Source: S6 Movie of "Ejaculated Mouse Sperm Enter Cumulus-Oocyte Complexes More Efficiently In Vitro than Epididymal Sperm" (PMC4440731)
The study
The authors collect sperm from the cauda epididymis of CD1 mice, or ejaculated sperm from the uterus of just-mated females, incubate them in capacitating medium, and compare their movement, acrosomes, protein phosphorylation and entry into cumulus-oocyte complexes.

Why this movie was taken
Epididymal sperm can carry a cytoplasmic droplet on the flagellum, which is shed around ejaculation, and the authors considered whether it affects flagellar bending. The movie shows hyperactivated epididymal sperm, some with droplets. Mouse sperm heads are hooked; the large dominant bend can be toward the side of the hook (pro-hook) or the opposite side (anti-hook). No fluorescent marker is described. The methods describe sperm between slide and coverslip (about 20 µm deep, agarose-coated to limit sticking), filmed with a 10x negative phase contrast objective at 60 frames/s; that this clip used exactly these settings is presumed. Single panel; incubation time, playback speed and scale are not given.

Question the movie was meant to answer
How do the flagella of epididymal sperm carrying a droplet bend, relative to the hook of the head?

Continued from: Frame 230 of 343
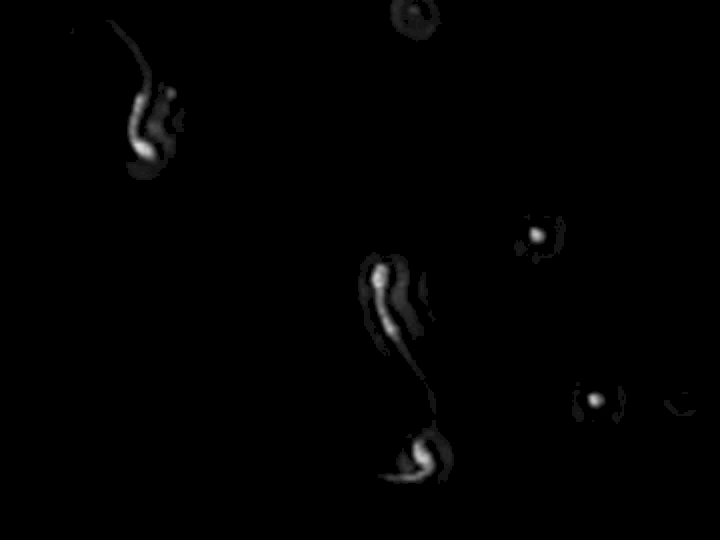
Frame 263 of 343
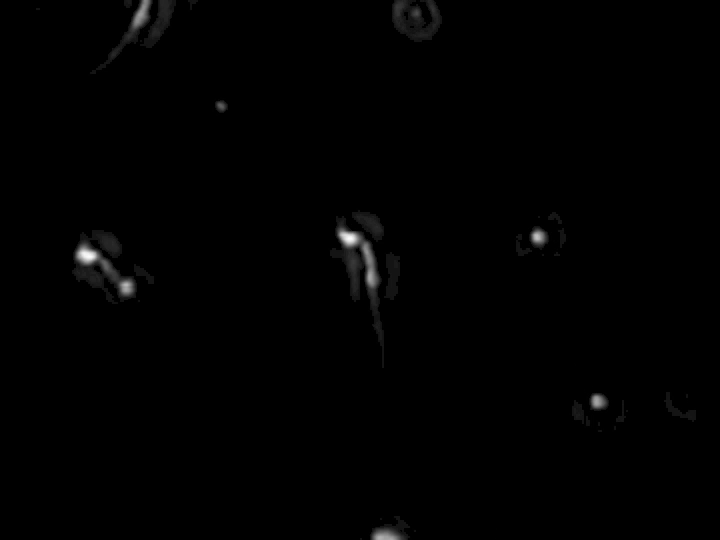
The middle droplet carrier shows a steady asymmetric beat. About every four to five frames its neck and midpiece bend sharply to one side, eight times in this stretch, and every deep bend falls on the same side; between them the midpiece straightens or bows only about a third as far the other way. That suggests one set of dyneins dominates, as in hyperactivation. The cell advances only about one midpiece length. At the last bend a faint head taper points away from the inside of the curve, a weak hint of anti-hook bending.

The upper-left carrier beats at about the same rate but more evenly, alternating deep bends on both sides with only a modest bias. It advances about three midpiece lengths and turns through at least a right angle as it goes, over many beats and not by holding one arch. Its swelling becomes a distinct sphere riding at the midpiece end, and the middle cell's is distinct too. The small sphere near its tail drifts separately and stays behind, so it is not attached.

The lower sperm reverses its bend and swims out; the head now at that edge may be another cell. A further sperm's tail enters at the opposite edge.

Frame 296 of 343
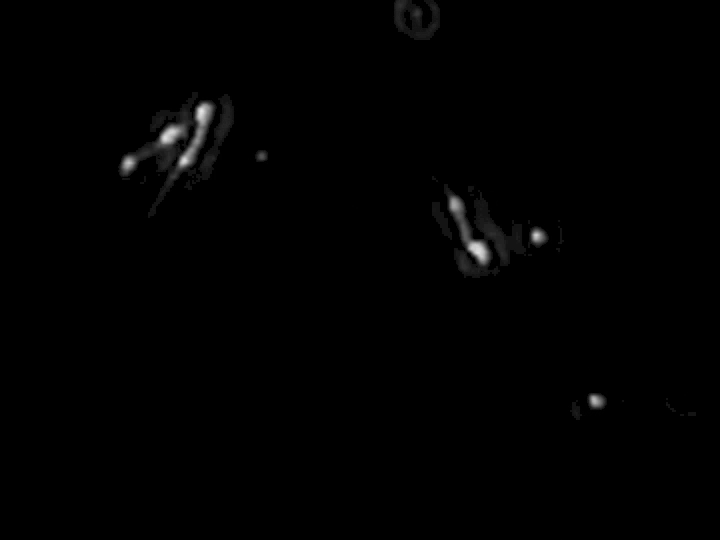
The middle droplet carrier makes a U-turn over about seven beats. Each beat bends the midpiece deeply to the side it favoured before, with a return stroke about half as deep, and the cell's body swings clockwise until its head faces nearly backward. The dominant side never changes, so the turn does not need a switch of dyneins or a roll. The left carrier also turns about half a circle clockwise, but its midpiece bends nearly as far to one side as to the other while it swims forward, so retained droplets accompany both strongly and weakly asymmetric beats. Both swellings stay at the midpiece end.

A third droplet carrier enters the field tail-first. It is not limp: its midpiece folds repeatedly to one side, with little or no opposite bend between folds. Yet it moves backward, faster than the small free sphere drifts. Flow probably carries it, perhaps faster at its own depth, and its one-sided beat evidently produces too little forward thrust to overcome this. The left carrier ends with its head beside this cell's midpiece, but contact is not certain.

A lower sperm, without an obvious swelling, crosses the edge while strongly bent. No head resolves a hook, so pro- or anti-hook remains open.

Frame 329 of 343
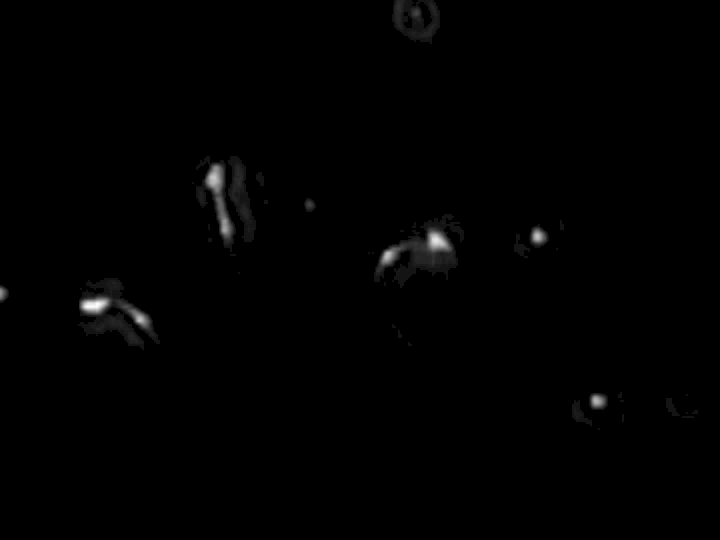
The middle and left droplet carriers turn tightly while beating every four to five frames, and the third beats without gaining ground. The middle carrier sweeps clockwise through about two thirds of a circle. All of its deep bends, about seven, still fall on its favoured side, with shallower returns, so neither a switch in dominant dyneins nor a lasting roll is needed; in other mouse sperm, cells that beat asymmetrically without rolling swim in circles (PMC4354980).

The left carrier crosses the third cell and swims clear, so any contact did not trap it. It turns more than halfway round in the same direction, alternating bends of about equal depth on the two sides.

The third carrier folds its midpiece repeatedly to the same side, with only brief straight or slightly opposite poses between, and late in the interval it bows clearly the other way. It still moves tail-first, now about as fast as the small free sphere, which supports flow as the cause. It is therefore an actively beating cell that is carried backward, not an idle one. All three swellings stay at the midpiece ends, so retained droplets accompany one-sided and alternating beats alike. No hook is resolved, leaving pro- or anti-hook open.

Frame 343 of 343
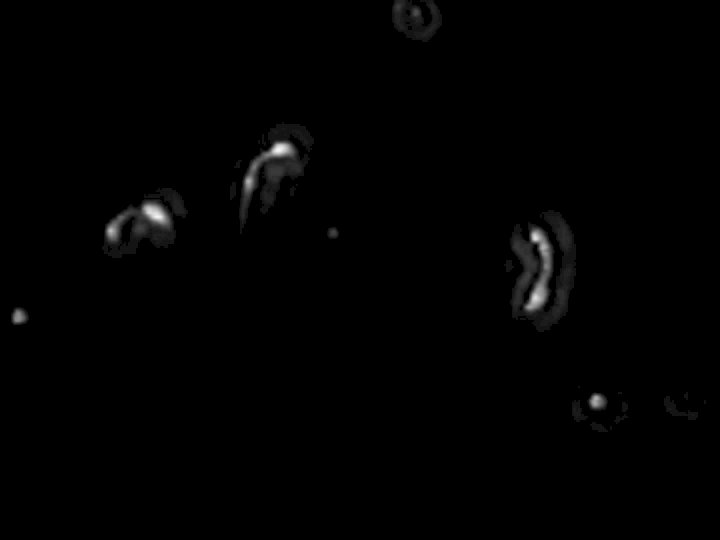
All three droplet carriers are now swimming actively. The left and upper cells climb head-first while two loose spheres drift downward, so flow cannot explain their progress. The upper cell is the third carrier, which has stopped moving backward. Its beat has also changed: deep bends to its usual side now alternate with opposite bends almost as deep, where earlier they were nearly one-sided. A more even beat may deliver more forward thrust, although a change in surface contact could also have released it. The left carrier alternates bend direction repeatedly and ends with its head folded toward the midpiece, as expected when dynein activity switches across the axoneme.

The middle carrier's head swings widely as it passes the stationary sphere, its net motion combining turning with advance. Its midpiece end finally overlies that sphere, so the bright spot there is no longer independent evidence of a droplet. The other two swellings stay attached, with thinner tails beyond.

Retained droplets thus permit deep bends, reversals and swimming here. Unresolved hooks leave pro- versus anti-hook bending undecided in these views.

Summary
Mouse cauda sperm swim when axonemal dyneins slide microtubule doublets, bending the midpiece and sending bends toward the tip. Calcium entry through CatSper is known to make these bends deep and asymmetric. Several cells carry a compact swelling at the midpiece end, probably a retained cytoplasmic droplet. In the first group (to frame 90) one carrier beats one-sidedly, about every ten frames, with little progress, more slowly than a neighbouring carrier. After a cut, a carrier and a droplet-free cell beat about every five frames, each with its deeper bends always on one side, while both circle the same way (98–220). After a second cut, three carriers are followed. The middle one bends deeply to one side in beat after beat as it turns (230–340); the left one alternates more evenly; the third beats one-sidedly while carried tail-first, then alternates more evenly and swims head-first (326–343). Older bends persist tipward beyond the swelling (226–230). Swellings stay attached while small spheres remain free, and no shedding is seen.

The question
The movie answers this partly. Droplet-bearing flagella bend deeply ahead of the droplet, straighten and reverse in every beat, so the remnant does not lock the midpiece, and a droplet-free cell shows the same asymmetry. Within each of the four clearly asymmetric cells followed, the dominant side did not switch. Its relation to the hook is not clear. Head outlines hint at anti-hook bending in the second group's carrier (98, 137, 180, 210), the middle carrier (263) and the third carrier, but in the first group's carrier the head leans toward the inside of its dominant bend, which would suit pro-hook. Anti-hook is therefore the commoner hint among carriers, not a finding. A droplet-free cell hinted at anti-hook bending at 218 and another at 226, then the latter bent the opposite way at 227. Unresolved hooks and few cells prevent showing which direction dominates or that droplets cause it.

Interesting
First, the dominant bend side stays fixed within single cells for many beats, and the four cells followed longest after the first cut all turn clockwise as viewed. In other mouse sperm, cells that do not roll circle, and a completed roll reverses the circle (PMC4354980), so these cells probably did not roll over. The companion clip of epididymal sperm is described as showing most cells switching patterns, so these records may be too short. I am fairly confident of the fixed side; higher-magnification, high-speed imaging with the hook resolved would link it to pro- or anti-hook bending.

Second, opposite curvatures meet near the droplet in the upper-left carrier (229–230). The midpiece–principal piece junction may be a mechanical transition, or a new basal bend may simply follow an older one. The S-shape is fairly clear, its cause is not. Curvature could be traced along flagella with droplets, without them, and before and after shedding.

Third, one carrier beats repeatedly to one side while it moves backward, then bends more evenly and swims forward. Asymmetry may cost it thrust, or flow at its depth or surface contact may have changed. The change in beat is clear, its cause is a guess; tracking with flow beads and a calcium reporter would test it.

